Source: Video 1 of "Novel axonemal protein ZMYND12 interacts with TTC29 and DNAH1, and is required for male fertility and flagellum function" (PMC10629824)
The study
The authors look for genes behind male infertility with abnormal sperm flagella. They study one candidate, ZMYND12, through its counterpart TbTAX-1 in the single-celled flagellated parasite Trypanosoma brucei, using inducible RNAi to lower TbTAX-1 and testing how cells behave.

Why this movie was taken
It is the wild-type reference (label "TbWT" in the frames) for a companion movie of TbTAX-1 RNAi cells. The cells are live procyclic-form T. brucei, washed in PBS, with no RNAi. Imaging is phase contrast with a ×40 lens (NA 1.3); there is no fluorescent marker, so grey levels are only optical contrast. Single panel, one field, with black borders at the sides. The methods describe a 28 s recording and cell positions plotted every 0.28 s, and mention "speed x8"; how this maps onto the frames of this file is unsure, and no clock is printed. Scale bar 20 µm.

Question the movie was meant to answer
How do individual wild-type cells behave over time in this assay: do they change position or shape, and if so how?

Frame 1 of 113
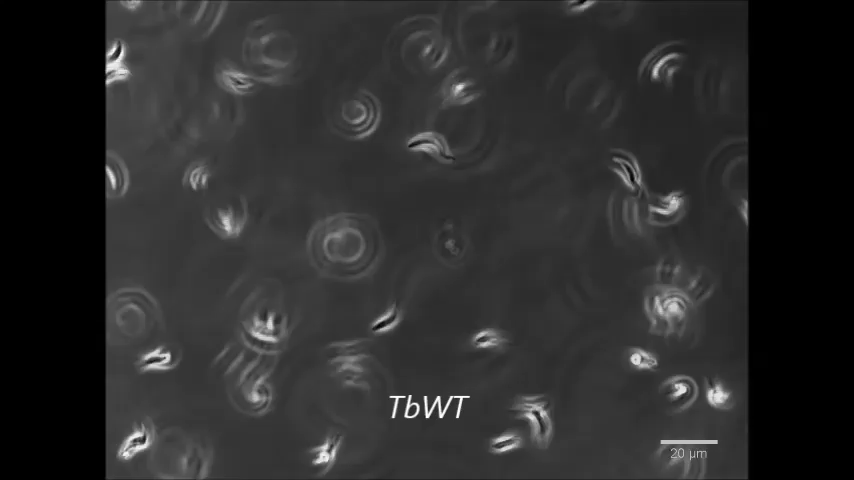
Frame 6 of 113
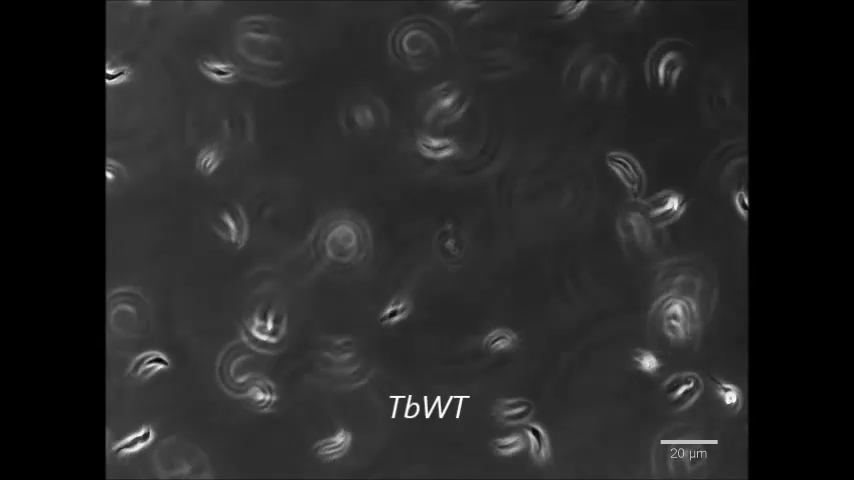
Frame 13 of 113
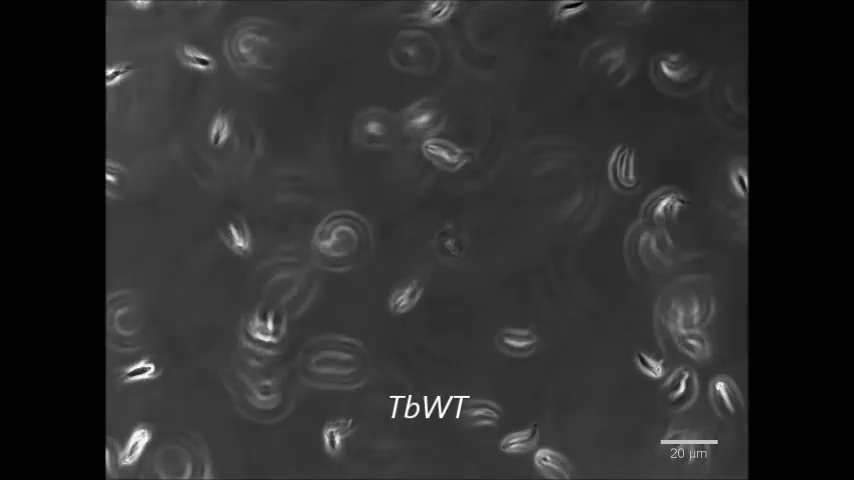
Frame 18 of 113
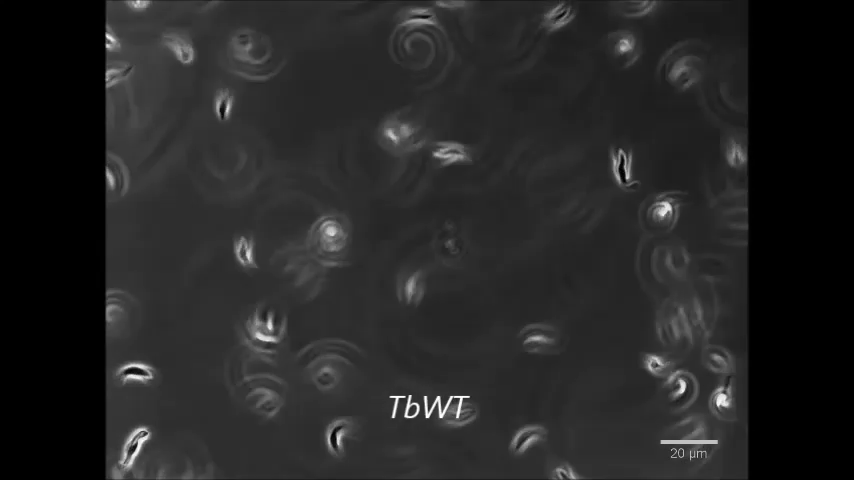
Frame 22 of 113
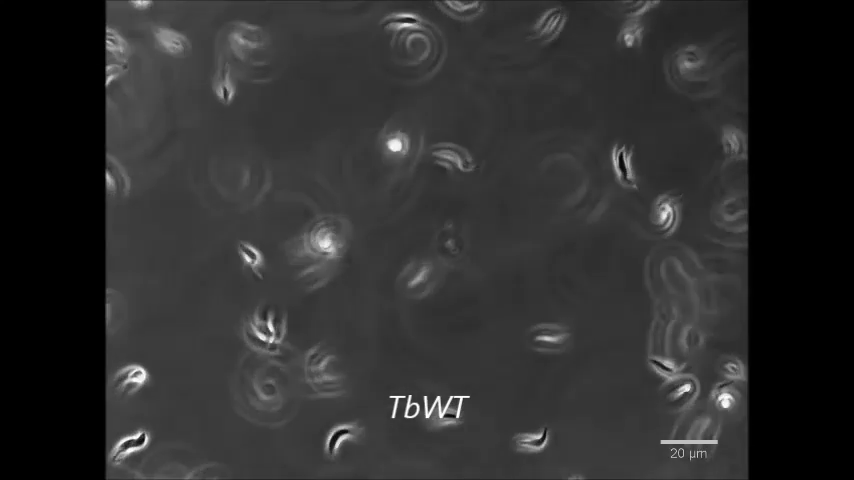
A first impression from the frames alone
A cell that seems to flex on the spot is a slow, persistent swimmer for the whole movie. Seen: short intervals suggest bending in place, and the notes read it that way. Following the cell across the contact sheets gives a nearly straight course of roughly 45 µm in 112 frames, about 0.4 µm per frame. It keeps this up through S forms, compact end-on forms, arches and repeated hooks. In several close-ups (about frames 22-56) a thin dark end points along the direction of travel. Inference: there is a slow, directed mode several times slower than the fast runners, not just a run state and a stationary state. The cause could be drag near the surface, a less propulsive waveform, brief beat reversals that subtract distance, or travel mainly in depth. It matters because a wild-type slow mode could be mistaken for a defect in the RNAi movie.

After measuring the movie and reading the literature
One slow but steady swimmer, probably ordinary
One normal trypanosome that looks as if it only wriggles in place creeps steadily in nearly one direction all through the movie; it is among the slowest of the travelling cells, but one field cannot show that it uses a separate way of moving.

First, what could not be shown. The claim of a separate slow way of swimming needs a gap in the speeds, a beat measurement and height above the glass. The gap test favours one group but would miss a small second group most of the time (power 17-36% for 2-4 slow cells of 16). Beat and height cannot be measured: there is no depth information, and at about 4 frames per second the flagellar beat is aliased.

What is seen is solid for one cell. Procyclic trypanosomes are pulled by a flagellum that bends the whole body, so a slow swimmer can look as if it merely wriggles. This cell covers 47 µm in 112 frames, 0.41 µm per frame, with R2 0.994 and forward advance in 8 of 8 blocks of 14 frames. There is no stage drift, the montage is continuous, and reverse tracking and 12 of 12 tracker settings give the same path. Its rear edge advances as linearly as its centre, so shape change does not create the motion. Its MSD exponent is 1.81, like three faster cells (1.67-1.79) and unlike a cell bending in place (1.06). It is not perfectly smooth: nearly a third of single-frame steps go backwards, and frames 35-49 contain a near-pause.

Speed rank supports the first reader more than my first analysis did. Among 15 distinct, reverse-checked, directed wild-type cells it is the 2nd slowest, 2.6 times below the median and 4.2 times below the fastest. Automatic windows had placed it mid-range, but they mix in non-travellers and errors. The speeds above it rise without a clear gap, so the simplest reading is the slow tail of one spread (about 70%); a distinct mode is not excluded (15%).

In the RNAi movie 3 of 12 checked cells travel at 0.30-0.50 µm per frame, overlapping this cell, while 9 of 12 are at 0.16 or below. Single cells can thus overlap between conditions; in these two fields the overall contrast remains clear. The source gives no speeds, and Figure 3E omits this cell but does plot a slow directed RNAi cell.

The nearest opened paper, PMC3358310, already reports slow trajectories with conserved speed but treats them as tumbling. What is left is a pair of slow, directed wild-type cells (2 of 15) in one field: a new case of a known kind, of low interest.

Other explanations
1) Distinct slow directed mode: for, the target holds one slow speed in 8 of 8 blocks and a second slow straight cell exists; against, no gap above it and one-group BIC preferred, with low power. About 15%.
2) Identity swap or drift: rejected. <2%.
3) Travel mainly in depth: sharpness rises 2.0 to 2.6 and darkest grey falls 35 to 5, so some depth change is likely; but the cell stays recognisable for 113 frames and matching the median runner would need about 100 µm of hidden travel (inference). About 3%.
4) Beat reversals subtracting distance: 30% back-steps against 16% in faster cell 1 and 39% in slower cell 12 follow the expected order, but would do so for any slow cell with equal jitter. The beat is aliased at about 4 frames/s (inference from 28 s for 113 frames). Cannot be tested.
5) Near-surface drag, weaker waveform or beat, dividing cell: compatible with 1 or the best explanation. Height, beat frequency and number of flagella cannot be measured here.
6) Fast bursts between stops: there is a pause-like span at frames 35-49, but every block advances and the rear edge is linear. Rejected beyond about 14 frames.

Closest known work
Nearest: PMC3358310 (passages opened): 3D tracking including procyclic cells; slow, fast and switching trajectories, with speed conserved along the slow ones; slow is treated as tumbling 'without relevant net displacement', divide at 5 µm/s. Same: slow cells that keep one speed. Left as new: this one cell is slow and directed (their speed is local, ours is net, so the two are not directly comparable).
PMC3116898 (passages opened): persistent, intermediate and tumbling swimmers, mean scaling exponents 1.6/1.4/1.2, similar speed in all modes; body distortion dominates short times. Same: persistence hidden by bending. Differs: in the passages read, no slow persistent subset.
PMC9536576 (passages opened): uninduced procyclic cells, net 4.62 µm/s against path speed 19.5 µm/s. Same: net advance far below apparent motion. Differs: population means.
PMC5570225 (passages opened): stage-dependent swimming; one procyclic cell in confinement moved slowly with reduced amplitude and beat reversals. Differs: tsetse tissue.
PMC10745224, PMC7987620, PMC6737910: search results only, not opened.

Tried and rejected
My earlier statement that the target sits in the middle of the speed range rested on automatic windows and is withdrawn: per cell it is 2nd slowest of 15. WT tracks 2, 18 and 21 failed the reverse test and were dropped, including cell 2, whose exponent (1.78) is no longer used; WT 6, 9, 20 and RNAi r11, r12 were dropped for likely swaps. Duplicates 24, 6c and 22 removed; cell 22 coincides with cell 4 where they overlap in time but gave 0.81 against 1.30 µm/frame, so a change of speed or a swap in that cell remains open. Periodicity of the centroid residual: no dominant peak (≤13%), and the beat is aliased. Positive control: the MSD test separates cells that stay in place (0.20-1.20) from travellers (1.64-1.91).

